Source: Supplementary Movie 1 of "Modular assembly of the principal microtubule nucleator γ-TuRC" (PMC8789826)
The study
The authors examine how γ-TuRC is put together and what the actin molecule built into it does. For the cell work they compare human RPE1-hTERT cells with normal GCP6 (a γ-TuRC subunit) with edited clones lacking the GCP6 N-terminus that binds actin.

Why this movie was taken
It is the unedited, wild-type GCP6 control; Movies 2 and 3 show the two edited clones. Live cells constitutively express γ-tubulin-mRuby2, a centrosome marker, and mNeonGreen-Lamin B1, a nuclear envelope marker. The display colours are swapped relative to the protein names: γ-tubulin is green, Lamin B1 is red. Single panel, DeltaVision wide-field system, one frame every 4 min. The printed h:min clock runs from -00:08 to 01:48; its zero is a reference event chosen by the authors. No scale is given for the movie.

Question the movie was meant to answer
How do the centrosomes and the nuclear envelope behave as a wild-type cell goes through mitosis, and how long does it take?

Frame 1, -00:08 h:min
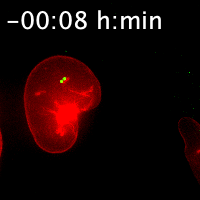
This RPE1 cell is preparing for mitosis with its nucleus still closed and its duplicated centrosomes still together. Each centrosome is a centriole-based organiser whose surrounding material holds γ-TuRCs, rings of γ-tubulin that template new microtubules. Before division, centrosomes normally recruit more γ-TuRC, are pushed apart by motors such as Eg5, and become the spindle poles. Lamin B1, a membrane-anchored filament protein, lines the inner nuclear envelope; mitotic kinases such as CDK1 take this lamina apart so microtubules can reach the chromosomes, and it re-forms around each daughter genome. The GCP6 N-terminus helps hold actin inside γ-TuRC, so this unedited cell sets the normal timing and centrosome behaviour against which the clones lacking it are judged.

Here γ-tubulin marks two compact, nearly touching foci, so duplication is done but separation has barely begun. They overlie the nucleus, probably lying on its upper or lower surface, beside a short lamin fold. The Lamin B1 rim is continuous, meaning the envelope has not broken down. The intense lamin mass at the nuclear indentation, with radiating creases, is probably deep infolding of the envelope, though a lamin aggregate is possible. Late G2 or early prophase fits best, but without a DNA marker chromosome condensation cannot be checked.

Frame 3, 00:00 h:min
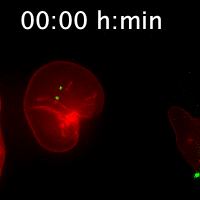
The centrosomes have now parted, so the cell has begun building a bipolar spindle while its nucleus is still closed. The two γ-tubulin foci move from nearly touching to about 2.4 times as far apart in 8 min, with the larger step in the first 4 min. That fits loss of the linker between them, followed by Eg5 sliding their antiparallel microtubules apart, probably helped by dynein anchored on the envelope. Both remain over the nucleus, and the pair has shifted toward the indentation. The authors' legend sets clock zero at this centrosome separation, and the unbroken Lamin B1 rim shows that the envelope is still closed at that moment.

Lamin B1 looks dimmer, but the neighbouring nucleus dims too and the whole drop falls in the first 4 min, so this is a single change of display scaling rather than lamina disassembly or steady bleaching; γ-tubulin recruitment cannot be judged across it. The former dense mass now resolves into folds converging on the indentation, which favours infolding over an aggregate. One fold ends beside a centrosome, possibly drawn by microtubule pulling.

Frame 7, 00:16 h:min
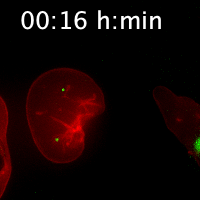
The centrosomes are being driven to opposite ends of the nucleus before its envelope opens, the prophase route to a bipolar spindle. The γ-tubulin foci go from slightly apart to nearly five times that distance, about half the nuclear length. The spacing grows fastest from 00:04 to 00:08, then slows, probably as Eg5-slid microtubules lose overlap; movement around the curved nuclear surface would also look slower in projection. One centrosome does most of the travelling, leaving the two similarly far from their nearest nuclear ends. Such unequal motion suggests added one-sided pulling, perhaps by envelope or cortical dynein, since simple mutual pushing need not be symmetric but gives no reason for it.

The Lamin B1 rim stays unbroken. The travelling centrosome crosses a long fold, whose outer part then flattens, and the infoldings at the indentation spread out, probably as microtubule forces or nuclear swelling remodel the envelope. The fold tip earlier beside it stays behind, weakening my idea that this centrosome was drawing it.

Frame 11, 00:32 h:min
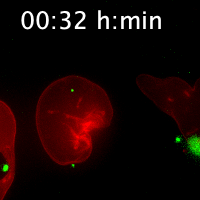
The centrosomes have nearly reached opposite ends of the still-closed nucleus, so the two future spindle poles are placed before microtubules can enter. Their γ-tubulin spacing rises from about half to roughly 85% of the nuclear length. It grows in widening steps until 00:28, then shortens slightly. The centrosome below the indentation leads, sliding off the nuclear face to the rim by 00:28, while its partner holds its place until 00:24 and then shifts outward. This renewed speed-up corrects my reading that fading Eg5 overlap was ending separation. The one-at-a-time motion again suggests local pulling, probably by dynein on the envelope or cortex, added to Eg5 pushing.

Lamin B1 still forms an unbroken rim over half an hour after separation began, so CDK1 has not yet triggered visible lamina disassembly. The infoldings rearrange and gather at the indentation, and the long fold gives way to two ridges, probably as the nucleus shifts and microtubules push on it. The γ-tubulin foci stay compact, so no clear rise in γ-TuRC recruitment is visible.

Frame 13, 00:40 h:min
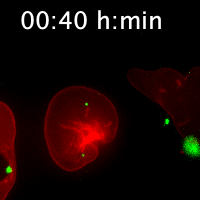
The centrosomes give up their near-end-to-end position while the nucleus is still closed, so calling the future poles "placed" was premature. Their γ-tubulin spacing barely changes until 00:36, at about 80% of nuclear length, then drops to about 60% by 00:40. The centrosome below the indentation goes from just outside the rim to overlying the lower lobe, and its partner moves inward toward the short fold. In other RPE1 work, dynein loaded on the prophase envelope brings the centrosomes onto the nucleus's shortest axis, and mitotic rounding is not the main determinant [PMC10791920]. If that axis here is the nuclear thickness, tilting out of the image plane would shorten the projected distance without bringing the centrosomes together. A true approach cannot be excluded, since separated centrosomes can move back toward the nuclear centre when Eg5 is inhibited, as shown in U2OS cells [PMC7262599].

The nuclear outline also becomes slightly smaller and rounder, consistent with early rounding. Lamin B1 packs into a denser mass at the indentation while the neighbour does not brighten, so the envelope is probably crumpling there. The rim remains continuous, so breakdown has not begun.

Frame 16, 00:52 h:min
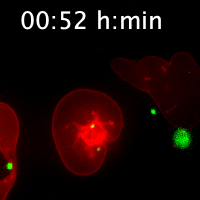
The centrosomes draw in over the nuclear indentation while the envelope stays closed, so the cell leaves the end-to-end layout well before spindle assembly. Their γ-tubulin spacing falls from about 60% to about 25% of nuclear length by 00:44, then stays near that. The centrosome away from the indentation makes most of the move, passing inward beyond the short fold; its partner shifts less. The abrupt step and stable plateau fit the axis turning toward the nucleus's thin dimension, with one centrosome above and one below, probably driven by envelope dynein. The partner's γ-tubulin signal, about equal until 00:36, now stays at roughly 55-70% of the other's, which weakly supports different depths, although unequal recruitment would look the same. A real approach, with inward forces beating Eg5, is not excluded.

Lamin B1 folds spread into a broader, star-shaped mass around the centrosome that moved in. Folding beside both centrosomes fits dynein hauling envelope along their microtubules, as known in prophase, which partly revives my pulling idea. However, the infolding predates their arrival, so they may instead have settled into it. The unbroken rim shows breakdown has not begun.

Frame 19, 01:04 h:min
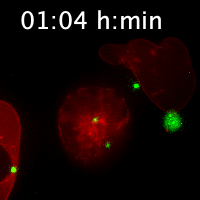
The cell now breaks down its nuclear envelope, ending prophase about an hour after centrosome separation began and giving microtubules access to the chromosomes. At 00:56 the Lamin B1 rim is still whole, with the folds drawn out along the line between the centrosomes. By 01:00 the rim blurs and fades at the indentation, beside the lower centrosome, and wrinkles elsewhere. By 01:04 it survives only as fragments, with lamin haze beyond the old boundary. The interphase neighbours keep intact rims, so this is disassembly, not bleaching. CDK1 and other kinases probably loosen the lamina, while dynein may tear envelope near the centrosomes. B-type lamins usually stay membrane-bound, so the haze probably includes envelope dispersing into the ER.

The γ-tubulin signal of the two centrosomes roughly doubles between 00:52 and 01:04, while one neighbour's centrosome stays level. This fits mitotic maturation, in which Plk1 promotes recruitment of extra γ-TuRC [PMC2695007]. Another neighbour's focus varies by up to about 1.5-fold, so focus may contribute but probably does not explain all of the rise. The centrosome spacing grows about 1.5-fold by 01:00, then partly shrinks, so the earlier plateau was temporary. No bipolar spindle can be inferred yet.

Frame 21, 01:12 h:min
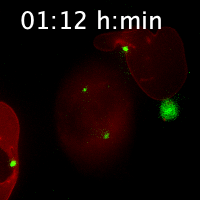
The cell moves into prometaphase, finishing envelope disassembly while its centrosomes separate again, now probably as poles of a forming bipolar spindle. By 01:08 Lamin B1 survives only as scattered rim fragments. By 01:12 almost all are gone, leaving a diffuse oval signal that extends well beyond the old nucleus, consistent with depolymerised lamina carried on envelope membrane absorbed into the ER of a rounded cell. Visible disassembly therefore takes about 12 min.

The γ-tubulin foci move about 1.8-fold apart, faster before 01:08 than after. The centrosome farther from the old indentation does most of the travelling. Without the nuclear barrier, Eg5 can push on overlapping spindle microtubules, though the axis tipping back into the image plane would also widen the projected gap. Neither microtubules nor chromosomes are labelled, so bipolarity remains an inference.

Together the poles still hold about twice their prophase γ-tubulin signal, so the gain seen at breakdown persists, as expected of matured centrosomes feeding spindle assembly. The pole near the old indentation now carries the larger share, through greater recruitment or better focus. Both remain dimmer than the neighbours' centrosomes, but cells can differ in reporter level, so each cell is best compared with itself.

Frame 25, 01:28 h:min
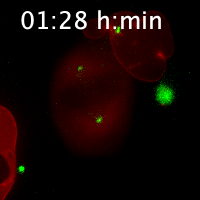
The cell now holds a stable bipolar spindle and is probably aligning its chromosomes, moving from prometaphase toward metaphase. The γ-tubulin foci stay at an almost constant distance and orientation through 01:20, then part by only about 8% by 01:28. That steadiness fits a spindle in which Eg5's outward push is balanced by inward motors and kinetochore tension. The late widening is too small to call anaphase. Faint γ-tubulin specks lie between the poles and almost none beyond them. γ-TuRC is known to be brought onto spindle microtubules by NEDD1 and augmin [PMC2695007], so the specks probably mark the spindle and strengthen the bipolarity inference.

The diffuse Lamin B1 signal clears between the poles, first as a dark patch to one side of the axis by 01:16, then also on the opposite side by 01:20, with weakly brighter signal between them. By 01:28 the patches join into a band crossing the axis, while lamin remains stronger around and beyond both poles. Chromosomes exclude lamin-bearing ER membrane, so this fits chromosomes lying around the young spindle and then gathering into a plate, though DNA is unlabelled. No lamina re-forms, so mitotic exit has not begun. The neighbouring nucleus develops deepening notches yet keeps its rim, showing that an interphase envelope can indent without disassembling.

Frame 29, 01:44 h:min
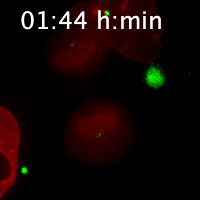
The cell leaves metaphase, divides and begins rebuilding two nuclei, completing the main steps of mitotic exit within 16 min. Its γ-tubulin poles part by about 15% by 01:32, then in their largest step by 01:36 as the cell elongates, reaching about 1.7 times the 01:28 distance by 01:40 and holding there. The lamin-poor zone between the poles thickens slightly by 01:32 and stretches to more than twice its length along the axis by 01:36, as expected if the chromosomes are moving apart with a midzone between them. That fits APC/C-triggered anaphase starting around 01:28-01:36, with spindle elongation probably driven by midzone sliding and cortical dynein.

A waist appears at 01:36, deepens by 01:40, and leaves two rounded daughters by 01:44, presumably through actomyosin furrowing. A thin bridge could remain unseen, so abscission cannot be claimed.

Lamin B1 is almost entirely diffuse at 01:40, with only faint streaks in each daughter, but gathers there by 01:44, elongated across the spindle axis and rim-like in the upper one. Falling CDK1 activity and phosphatases probably let lamin-bearing membrane reassemble on the chromosomes. Each centrosome sits on the polar side. The lamina returns about 44 min after the rim first opened. By 01:44 the poles keep only about a quarter of their 01:28 γ-tubulin signal, and the specks between them are gone, while a neighbour's centrosome holds steady. This supports γ-TuRC shedding at mitotic exit, though defocus could contribute.

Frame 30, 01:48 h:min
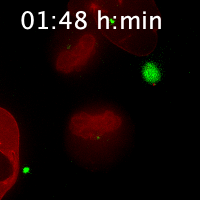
Both daughters now consolidate their nuclear envelopes, moving through telophase toward early G1. Within 4 min Lamin B1 becomes brighter and sharper around each genome while the cytoplasmic haze weakens, especially in the upper daughter; the interphase neighbours do not brighten similarly, so this is recruitment rather than display scaling. Lamin-bearing membrane is probably spreading over the chromatin, with some lamin entering through newly assembled nuclear pores.

The nuclei look larger, consistent with early import and chromatin decondensation, although refocusing could exaggerate it. The lower nucleus is distinctly scalloped, probably because envelope still follows the uneven surface of the packed chromosomes. Its cell remains round, so respreading has not visibly begun.

The γ-tubulin foci stay faint, polar and almost equally far apart, so pole separation has ended. In this control, visible lamina disassembly began about 01:00, anaphase probably about 01:28-01:36, and both daughters have recognisable nuclei by 01:48. Abscission remains unresolved.

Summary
Centrosomes carry γ-TuRCs that nucleate spindle microtubules; motors position them, while kinases and phosphatases dismantle and rebuild the lamina. At -00:08 this wild-type RPE1 cell has two nearly touching γ-tubulin foci over a closed nucleus. They part by 00:00, probably through linker loss and Eg5, and span up to about 85% of nuclear length at 00:28. From 00:40 to 00:52 their projected spacing falls to about 25%, through axis tilting or true approach, and Lamin B1 folds gather beside them. The rim is whole at 00:56, opens beside the lower centrosome at 01:00 and is almost gone by 01:12. Across breakdown the centrosomes' γ-tubulin signal about doubles, probably by mitotic γ-TuRC recruitment, and they separate again. Until 01:28 the poles hold a near-constant distance, with γ-tubulin specks between them and a lamin-poor band suggesting aligned chromosomes. Anaphase probably starts at 01:28-01:36; poles reach about 1.7 times their earlier spacing by 01:40, and furrowing yields two rounded daughters by 01:44. Lamin B1 gathers around each genome at 01:44 and sharpens by 01:48, while γ-tubulin at the polar-side centrosomes fades to about a fifth of its 01:28 level.

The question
The movie answers clearly for the order and envelope timing, but partly for centrosome behaviour. Centrosomes separate about an hour before breakdown (-00:08 to 00:00; the legend sets zero here). The lamina visibly opens at 01:00 and disperses by 01:12. The authors' legend instead lists breakdown at 01:32, when the rim has been gone for about 20 min and the poles are already parting, so its criterion is not the first opening of the rim. Anaphase probably follows about 28-36 min after first opening (01:28-01:36), and daughter lamina appears at about 44 min (01:44, clearer at 01:48, the legend's time). Separation to nuclear re-formation takes roughly 1 h 45 min, each event uncertain by at least one 4-min interval. In the two edited-clone movies the rim opens later, at about 01:28 and 02:00, with anaphase about 30 and 40 min after that, so most of their extra time lies before breakdown. Depth, chromosomes and microtubules are not shown, so true centrosome distance, metaphase and bipolarity are inferred; abscission remains unresolved, and γ-TuRC recruitment is supported but not calibrated for focus. One cell per line cannot define normal variation or test the GCP6 edit.

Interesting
The centrosomes nearly span the nucleus at 00:28-00:32, yet lie close in projection over folded envelope at 00:52. The spindle axis may turn before breakdown, with dynein gathering envelope. The same wide-then-close sequence occurs in both edited clones, so it does not need the GCP6 N-terminus. The projected change is certain; its cause is moderately supported, since folds existed at -00:08. Fast 3D imaging with timed dynein or Eg5 inhibition would test it.

The neighbour beside the dividing cell has a nucleus with a deep gap, possibly a ring. Its centrosome lies in the gap at 00:32, overlies the nuclear arm at 01:00, is back in the gap at 01:08 and is outside the nucleus by 01:28, so it probably passed over or under the arm after an earlier excursion. I am fairly sure of the relocation, less of the ring; a wider 3D view with microtubule labelling would test both.

Another neighbour carries a large γ-tubulin-channel body, distinct from its compact focus, from its entry into the field at about 00:04 until 01:48. It could be aggregated or lysosomal reporter, or out-of-focus debris; it travels with the nucleus, which makes loose debris less likely. I am unsure; z-stacks, endogenous γ-tubulin and pericentrin staining, and a lysosome marker would discriminate.

